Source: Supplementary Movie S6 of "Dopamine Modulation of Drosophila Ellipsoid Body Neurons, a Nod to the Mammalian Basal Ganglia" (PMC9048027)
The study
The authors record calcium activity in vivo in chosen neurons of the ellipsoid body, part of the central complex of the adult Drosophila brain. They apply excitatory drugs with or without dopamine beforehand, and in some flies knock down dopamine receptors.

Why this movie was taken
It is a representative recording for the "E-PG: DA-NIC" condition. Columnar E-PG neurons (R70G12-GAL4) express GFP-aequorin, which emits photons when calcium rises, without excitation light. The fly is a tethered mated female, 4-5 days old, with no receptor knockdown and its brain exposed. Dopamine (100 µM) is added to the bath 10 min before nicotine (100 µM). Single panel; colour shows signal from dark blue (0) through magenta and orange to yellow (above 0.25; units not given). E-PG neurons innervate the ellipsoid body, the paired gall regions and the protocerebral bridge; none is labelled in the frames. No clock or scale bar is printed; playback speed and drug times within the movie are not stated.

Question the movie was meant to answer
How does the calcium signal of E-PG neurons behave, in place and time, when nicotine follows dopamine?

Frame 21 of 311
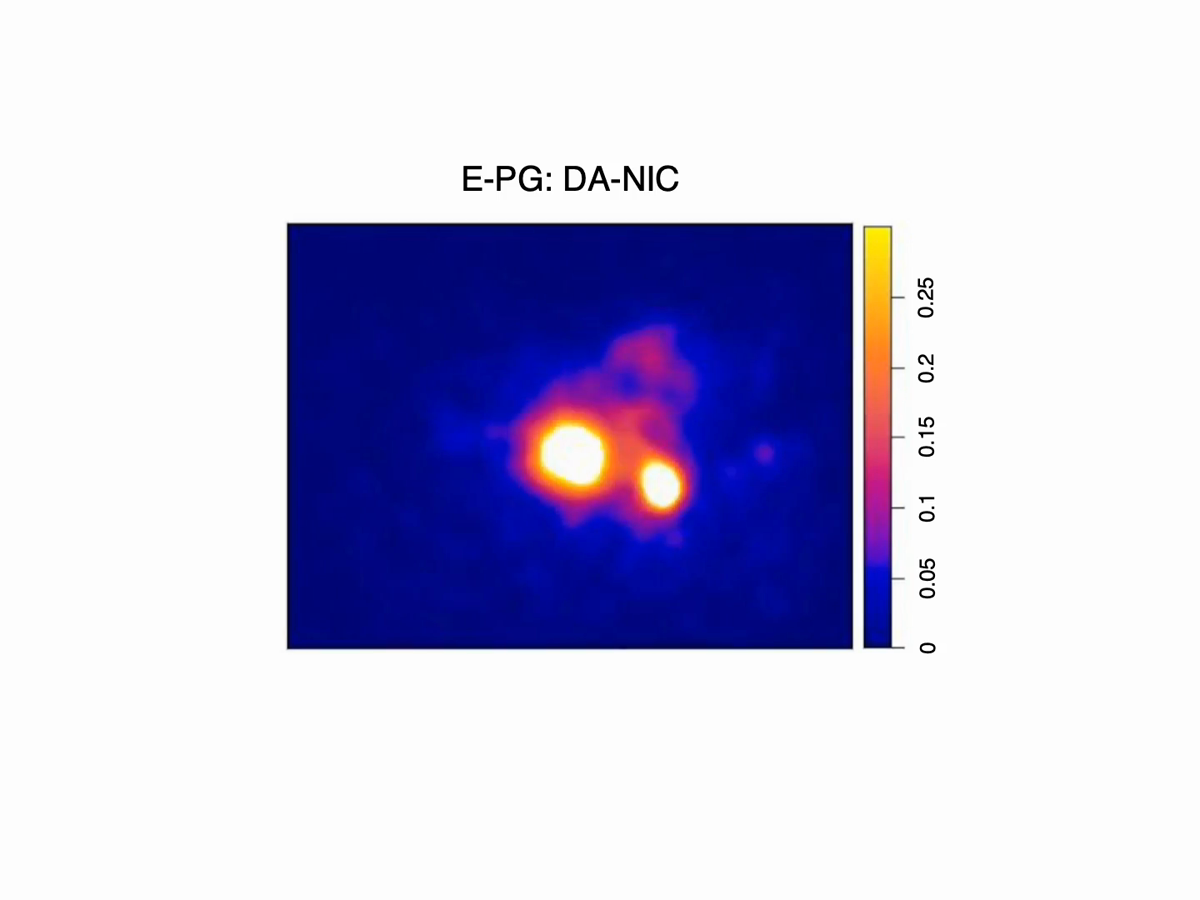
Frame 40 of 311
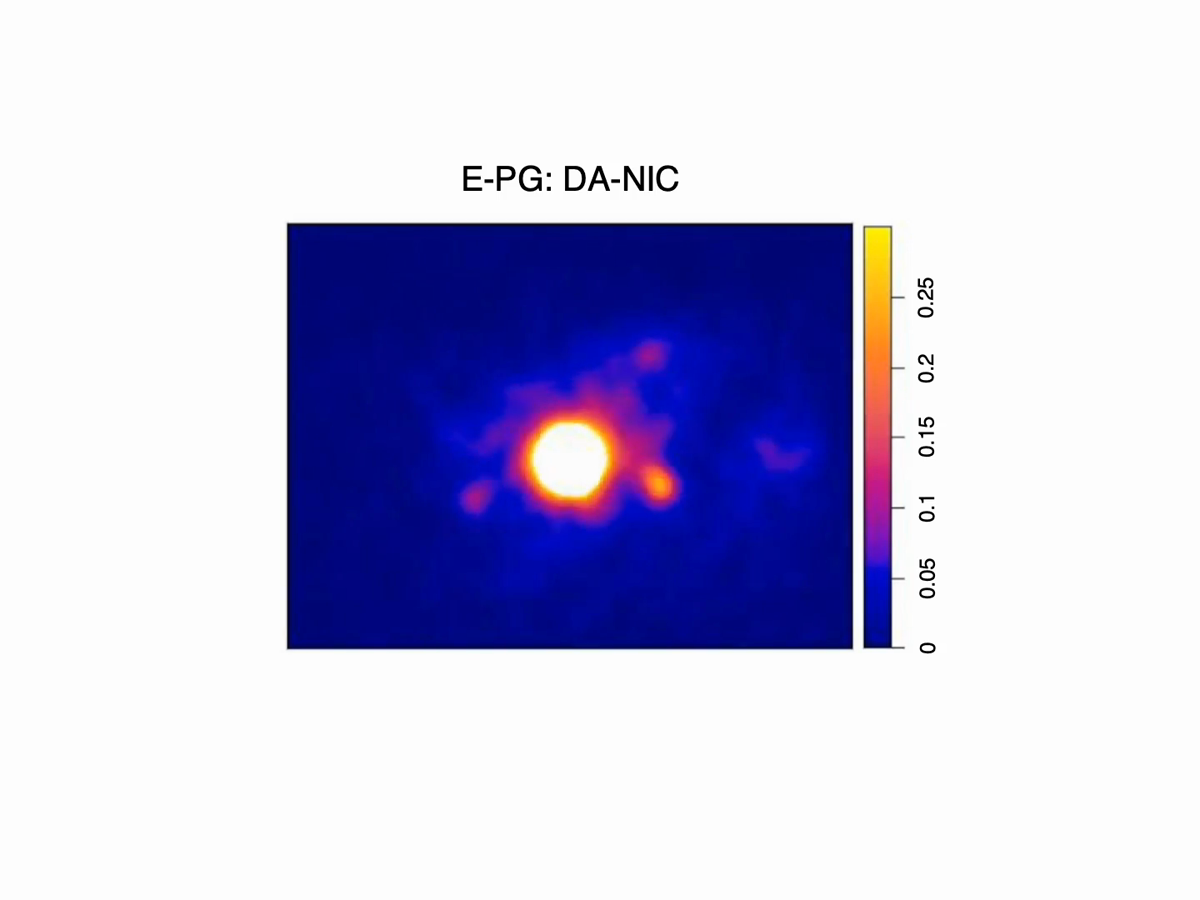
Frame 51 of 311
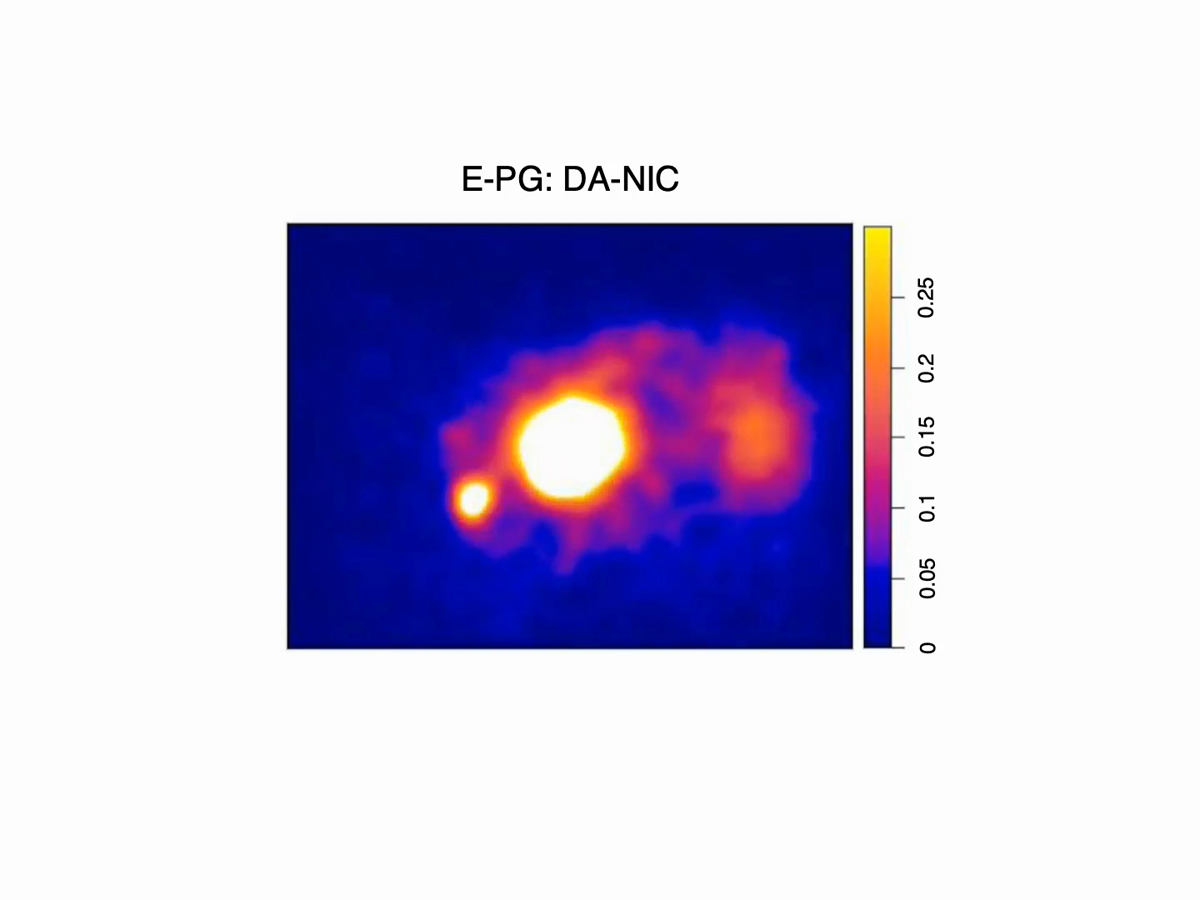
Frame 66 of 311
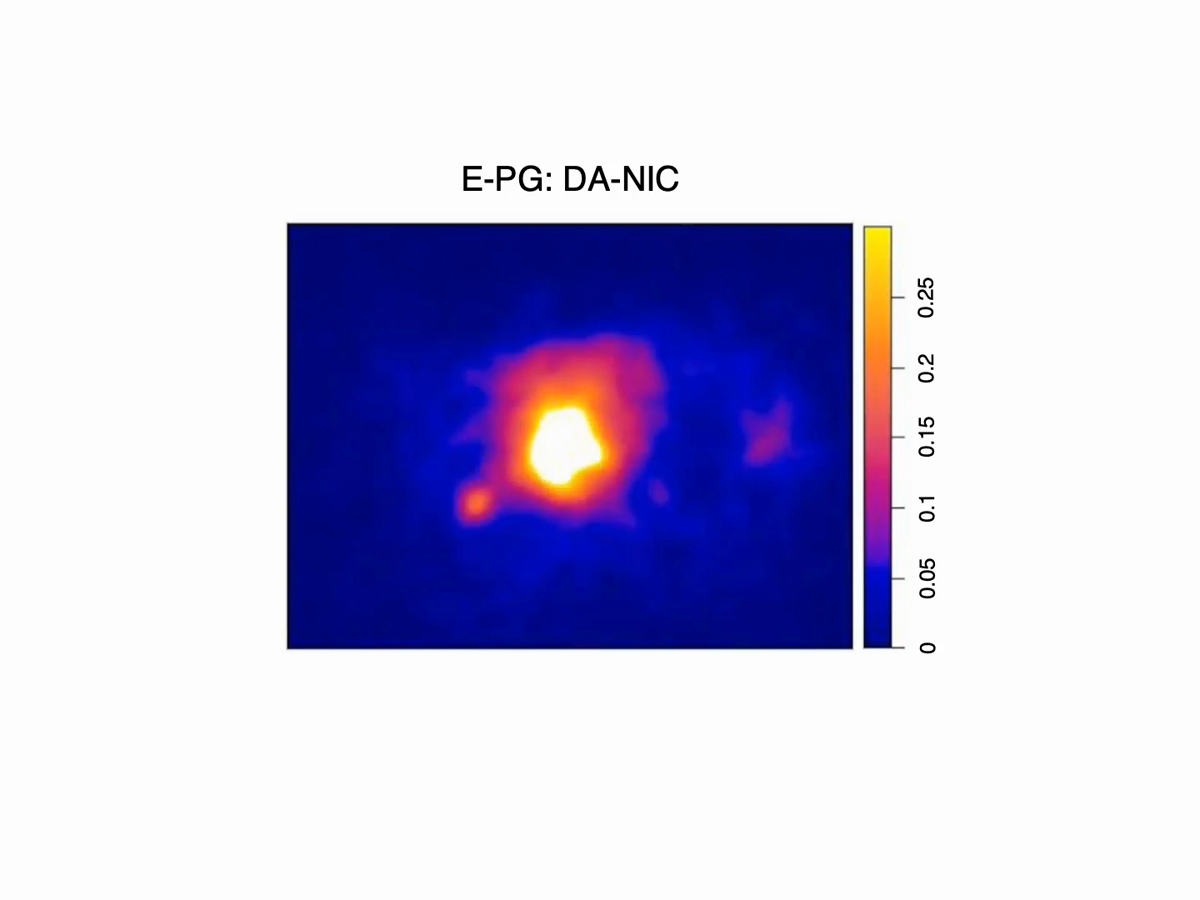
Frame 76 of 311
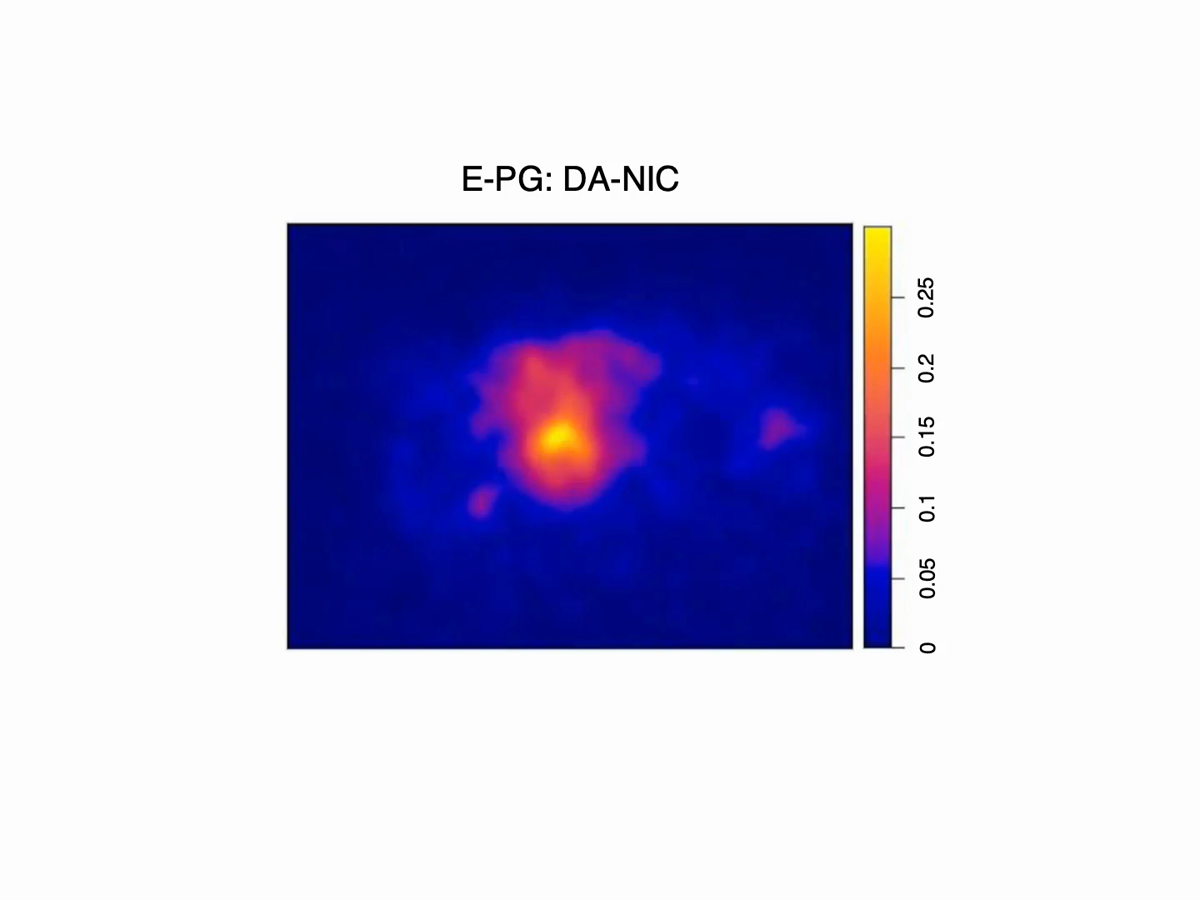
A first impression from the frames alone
The response has a second, abrupt network-wide step after the core is already off scale. Seen: from about frame 21 to 45 the core is off scale and roughly stable while its surroundings retreat. By frame 51, about one or two signal maps after frame 45, the second flanking focus is off scale, a broad outer domain near 0.2 appears from faint spots, the core enlarges and weak signal joins core to outer domain. Inference: a drug slowly diffusing into tissue should recruit compartments gradually. A joint jump in separated compartments looks more like a threshold event, such as recurrent cholinergic excitation, synchronous calcium-store release or release from inhibition. My summary recorded no broad outer domain in the nicotine-only recording, so this step is the best single candidate for a dopamine-enabled event, but that rests on one fly per condition.

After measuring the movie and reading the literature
Nicotine's second calcium surge also occurs without dopamine
After dopamine then nicotine, the compass neurons of one fly brighten in two waves, the second sharply lighting the core, one gall-like spot and one lateral area, but the one nicotine-only fly filmed also shows a second, slower wave, so the movie does not show that dopamine creates it.

E-PG neurons link the ellipsoid body to the galls and protocerebral bridge. The first reader saw, in a fly given dopamine then nicotine, an abrupt network-wide second step, and suggested a threshold event enabled by dopamine. The decisive tests, per-fly traces at fine time resolution and drugs blocking spikes or calcium stores, cannot be run here.

A second rise is real in this one fly. Mean signal doubles from frame 36 to 51, mostly at frames 46 and 51. The corners stay dark and the area grows at every threshold tested. After removing the core's glow, two of seven regions outside the core clearly step: the left flanking spot and a right lateral domain. Both were rising beforehand. The right flank fades through the step, the dorsal patch rises above the glow two maps later, and the left lateral domain flashes 13 maps later. So it is a joint rise of some parts, not of the whole network.

A second rise also occurs in the only nicotine-only E-PG movie (1 of 1): .0215, .0177, then .0261. It again includes the left flank and right lateral domain. Dopamine is therefore not needed for a second rise. The nicotine-only version is slower, smaller and less synchronous: there the two regions peak four maps apart, against the same map after dopamine. That contrast favours the first reader's idea of a sharper event, but one fly per condition cannot separate dopamine from fly-to-fly variation.

My inference is staggered recruitment of compartments (about 0.5), with a threshold-like circuit or store event next (about 0.3). A tidy spread from one side of the brain to the other does not fit: each movie has a second-phase region on the side that lit first, and the nicotine-only fly never lights a right flank.

The paper's nicotine-only E-PG mean already has a shoulder about 9 s before the ellipsoid-body peak, and Dop1R2-knockdown flies have a pre-peak. Dop1R1-knockdown flies show no clear one. The text, read to the end, does not discuss these, and gives no time course for control E-PG flies after dopamine. The nearest other paper I opened, on mushroom bodies, reports a two-phase nicotine response assigned to different compartments.

What remains new is small: where the second rise appears in E-PG flies (2 of 2 movies). Its cause, its frequency and any dopamine effect are untested. Raw photon records per fly, aligned to nicotine and with regions drawn on the lateral domains, would decide.

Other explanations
(a) Threshold event (recurrent excitation, store release, loss of inhibition): FOR: mean signal doubles (x2.0) from frame 36 to 51, and 2 of 7 outside regions peak with the core expansion in one map. AGAINST: both were rising earlier, 4 of the 7 show no excess at the step (right flank, left outer, dorsal, left control patch) and 1 only a small bump. Untested by drugs. About 0.3.
(b) Dopamine enables the second step: FOR: Video3's second rise is slower (at most +.0026 per map against +.0121; x1.47 over seven maps) and its outer domain weaker (.063 against .175). AGAINST: a second rise exists in 1 of 1 nicotine-only E-PG movie and pre-peaks are plotted without dopamine (Figures 4C, 8D). About 0.1 for enabling; sharpening stays open.
(c) Core glow, smoothing or colour scale: explains much of the joining haze and the smaller apparent rises, but not left flank or right outer; the left outer region at similar distance stays at .012 or less. About 0.03 for the step.
(d) Gain change, drift or spliced frames: corners flat; left flank centroid moved about 1 px horizontally and 3 px vertically; core centroid about 5 px vertically as its off-scale area grew. About 0.03.
(e) Second drug dose or KCl: the dopamine protocol puts KCl 10 min after nicotine (Figure 5A); the map interval is not stated, so this is not fully excluded. About 0.04.

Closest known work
PMC4596083 (passages opened): in vivo bioluminescence with nicotine in mushroom bodies. SAME: nicotine alone gives two phases (about 2200 then 1800 photons/s, about 6 s apart), assigned to calyx then cell bodies. DIFFERS: another neuron type, flow application, phases not described as a sharp joint rise. PMC9048027 (source, opened): plots a two-step nicotine-only E-PG mean but does not discuss it. PMC1803028 (listed only): the method. LEFT AS NEW: only the spatial detail in E-PG flies, that the second rise includes the left flank and a right lateral domain outside the paper's ROIs (2 of 2 movies).

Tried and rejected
The first map splitter over-split the movie and a script ran out of memory; a check replaced both. My earlier reading of ordered recruitment from one side to the other was dropped: the two E-PG movies disagree with it. Gain, drift, colour-edge and core-glow accounts of the step were rejected, though glow explains much of the haze. R2 and R5 movies give no test of E-PG: Video1 has one main peak; Video4 (R2 dopamine-nicotine) peaks at .0390, falls to .0131 and holds a plateau near .0140 while a lateral patch brightens; Video5 stays weak; for Video2 only the first 60 of 83 maps were printed, still rising. Anatomical names for the outer domains were not assigned; galls are named by position only.

